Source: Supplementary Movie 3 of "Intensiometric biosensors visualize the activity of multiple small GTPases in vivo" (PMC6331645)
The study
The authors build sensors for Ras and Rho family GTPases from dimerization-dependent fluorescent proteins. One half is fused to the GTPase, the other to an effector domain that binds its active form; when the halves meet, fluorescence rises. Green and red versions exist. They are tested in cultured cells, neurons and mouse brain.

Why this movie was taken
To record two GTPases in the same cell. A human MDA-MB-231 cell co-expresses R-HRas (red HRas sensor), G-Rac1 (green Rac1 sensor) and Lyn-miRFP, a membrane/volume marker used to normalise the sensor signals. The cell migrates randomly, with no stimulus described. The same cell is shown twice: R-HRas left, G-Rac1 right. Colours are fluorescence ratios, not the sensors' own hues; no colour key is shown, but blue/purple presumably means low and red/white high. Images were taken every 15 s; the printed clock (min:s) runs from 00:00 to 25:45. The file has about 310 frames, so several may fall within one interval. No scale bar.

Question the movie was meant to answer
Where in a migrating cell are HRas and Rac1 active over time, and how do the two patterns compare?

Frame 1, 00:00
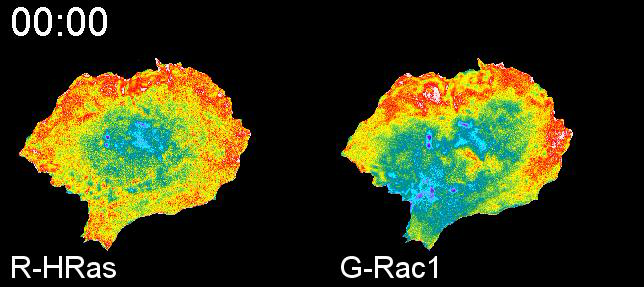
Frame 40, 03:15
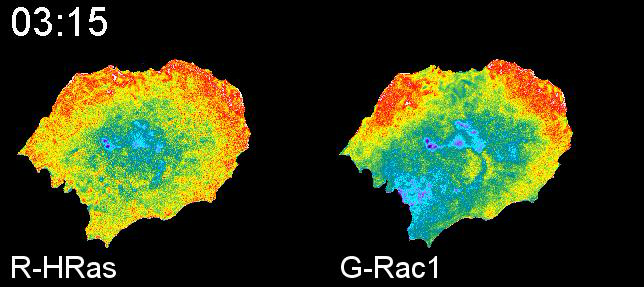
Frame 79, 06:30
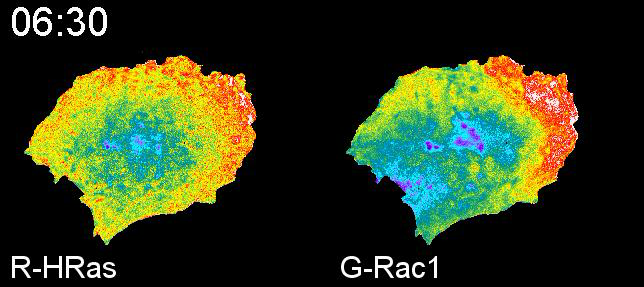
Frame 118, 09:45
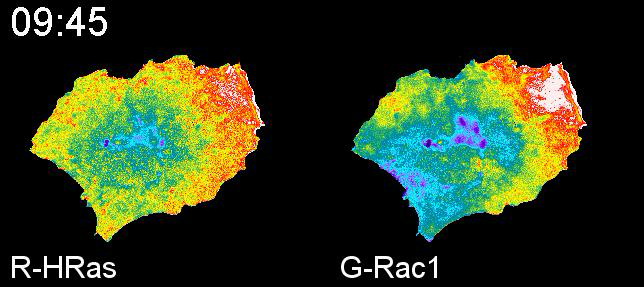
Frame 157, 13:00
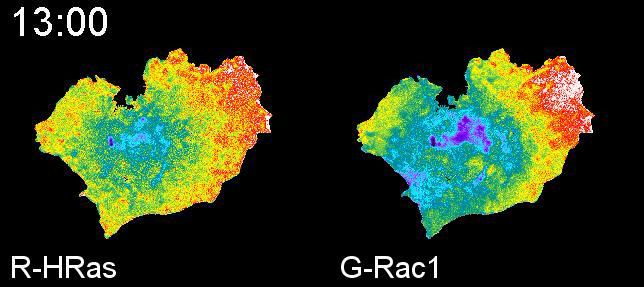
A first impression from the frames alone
Persistent Rac1-high central patch with no HRas counterpart, possibly nuclear or perinuclear Rac1. The Rac1 map shows a central patch from start to end. It is modest at 00:00, compact and intense around 14:40-16:15, smaller by 19:30, and larger again from about 22:10. It travels with the cell body. The HRas map has no matching rise, although around 14:40-16:15 a curved low-HRas line appears to lie along its border, suggesting a rounded structure. Both ratios share Lyn-miRFP, so low marker alone should lift both. Known from other work: Rac1's C-terminal polybasic region can act as a nuclear localisation signal, and Rac1 also occurs on endosomes. The guess is a nuclear or endomembrane Rac1 sensor pool, active or only enriched. A dorsal ruffle lasting over 25 min in one place seems less likely.

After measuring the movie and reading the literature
Lasting Rac1 sensor patch near cell centre
In one crawling breast cancer cell (the only one filmed with this sensor), a patch about 9 micrometres wide near the cell centre keeps a locally raised Rac1 sensor ratio in all 310 frames while the HRas ratio barely rises there, but the movie cannot show whether this is active Rac1, sensor piled up there, or an imperfect membrane marker.

What could not be tested comes first. The files hold no raw channels, organelle markers, z-stacks or binding-dead sensor for this cell, and my attempt to recover marker level from pixel noise failed. Whether Rac1 is active in the patch, and in which compartment, is therefore open. One published control leans against activity: GA-Rac1 without its effector half looks slightly brighter over the cell body, by eye in one cell.

What is seen: in 1 of 1 cell and 310 of 310 frames, a patch near the cell centre has a higher Rac1 ratio than its surroundings (1.30-1.65 by time bin), while HRas there averages 1.07. None of nine control seeds in the same cell held such contrast. The patch is about 9 um wide and its area varies 4-5 fold.

Several measurements narrow the reader's account. The patch is high only locally: its ratio is near the whole-cell mean and well below the leading edge. The later rise in contrast comes partly from a falling ring. HRas is not absent: its contrast follows Rac1's over time (r = 0.40). The patch only partly follows the cell body, and the size of the lag depends on method: 12 versus 38 px by centroid against the violet region, 16 versus 22 px by registration against the HRas centre. The curved line is low in both maps and often splits the patch, as a marker-rich membrane would do.

The reader's logic that low marker lifts both ratios holds around masked pixels, and the patch does not behave that way. Still, a Lyn-anchored marker does not follow cytosolic Rac1. I put a juxtanuclear sensor pool, enriched and perhaps partly active, at about 40%, a normalisation effect at 33%, a ventral or dorsal actin structure at 15%, and nuclear Rac1 at 10%.

No other movie carries a Rac1 sensor. Movie 4, HRas only, lacks such a patch in 20 of 20 sampled frames. The source shows the patch in Fig. 1h without comment; Supp. Fig. 6c shows one more G-Rac1 cell with something similar, and also a FRET-HRas cell with a central warm patch, which counts against Rac1 specificity. The nearest paper opened, PMC5974301, already reports perinuclear Rac1 activity and cites it in migrating fibroblasts. What remains is one lasting patch in one cell. Clock, legend and figure imply 5, 15 and about 10 s per frame, so it lasted 26 to 77 min.

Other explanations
1. Normalisation effect (about 33%): basal green signal or cytosolic Rac1 sensor over a place poor in Lyn-miRFP, with HRas sensor lost along with the marker. For: Lyn marks membrane while Rac1 has a cytosolic pool (established knowledge); Supp. Fig. 8a hint; the shared time course (r = 0.40). Against: HRas and marker would have to fall together almost exactly; masked pixels are not enriched in the patch (9.8 vs 8.9 per 10,000). Missing test: raw channels.
2. Ventral actin rosette, adhesion-linked Rac1 patch or dorsal ruffle (about 15%). For: it may move less than the cell body and it fluctuates; Rac1-positive ventral rosettes are published for MDA-MB-231 (PMC4370635). Against: those expand outward as waves and in control cells form near edge protrusions; this patch stays in place and is not ring-shaped; the smaller shift is weak by registration (16 vs 22 px). Missing test: F-actin, z-stack.
3. Nuclear Rac1 (about 10%). For: nuclear Rac1 sensor pools are published (PMC3936235). Against: about 9 um is small for a nucleus in a roughly 100-um-wide cell; area varies 4-5 fold; a low-ratio line crosses it. Missing test: nuclear stain, so not excluded.
4. Noise, display or repeated-frame artefact (under 2%): 310/310 frames, 0 of 9 control seeds, no repeats.

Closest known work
Nearest, opened at passages: PMC5974301. Raichu-Rac1 FRET shows perinuclear Rac1 activity controlled by STEF/TIAM2 in U2OS, and it cites a FLAIR report of juxtanuclear Rac1 activation in migrating fibroblasts (that report itself not opened). Same: Rac1 signal next to the nucleus, in migrating cells in the cited work. Differs: measured around the nuclear envelope, other cells and sensor, no HRas in the same cell. What is left as new is small: a compact, lasting patch seen beside a nearly flat HRas ratio in one MDA-MB-231 cell, with activity unproven.
- PMC3936235 (opened at passages): nuclear Rac1 dual-chain FRET sensor, activated nucleus-wide after DNA damage in NIH3T3. Differs: induced, whole nucleus.
- PMC4370635 (opened at passages): Rac1-dependent ventral rosettes in MDA-MB-231. Same line; differs in expanding ring shape.
- PMC12377714 (opened at passages): front-biased Ras and Rac1 in collective migration; no perinuclear passage was returned.
- PMC6369537 and PMC10234108: search results only, not opened.

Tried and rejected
- Recovering marker level from shared pixel noise: covariance near zero almost everywhere, no working positive control, discarded.
- Masked pixels as a sign of low marker in the patch: 9.8 vs 8.9 per 10,000 px, no enrichment.
- Local R-H correlation: NaN at first, then 0.71-0.75; expected from a shared denominator, so not evidence of shared biology.
- Tracking the largest violet component jumped between components; weighted centroids and registration replaced it. The two disagree on how far the patch lags, so I dropped the firm claim that it moves separately.
- Claim that the patch strengthens as the cell polarises: dropped, because core ratio shows no net rise.
- Frame-difference spectrum to settle the interval: no clear 3-frame period.

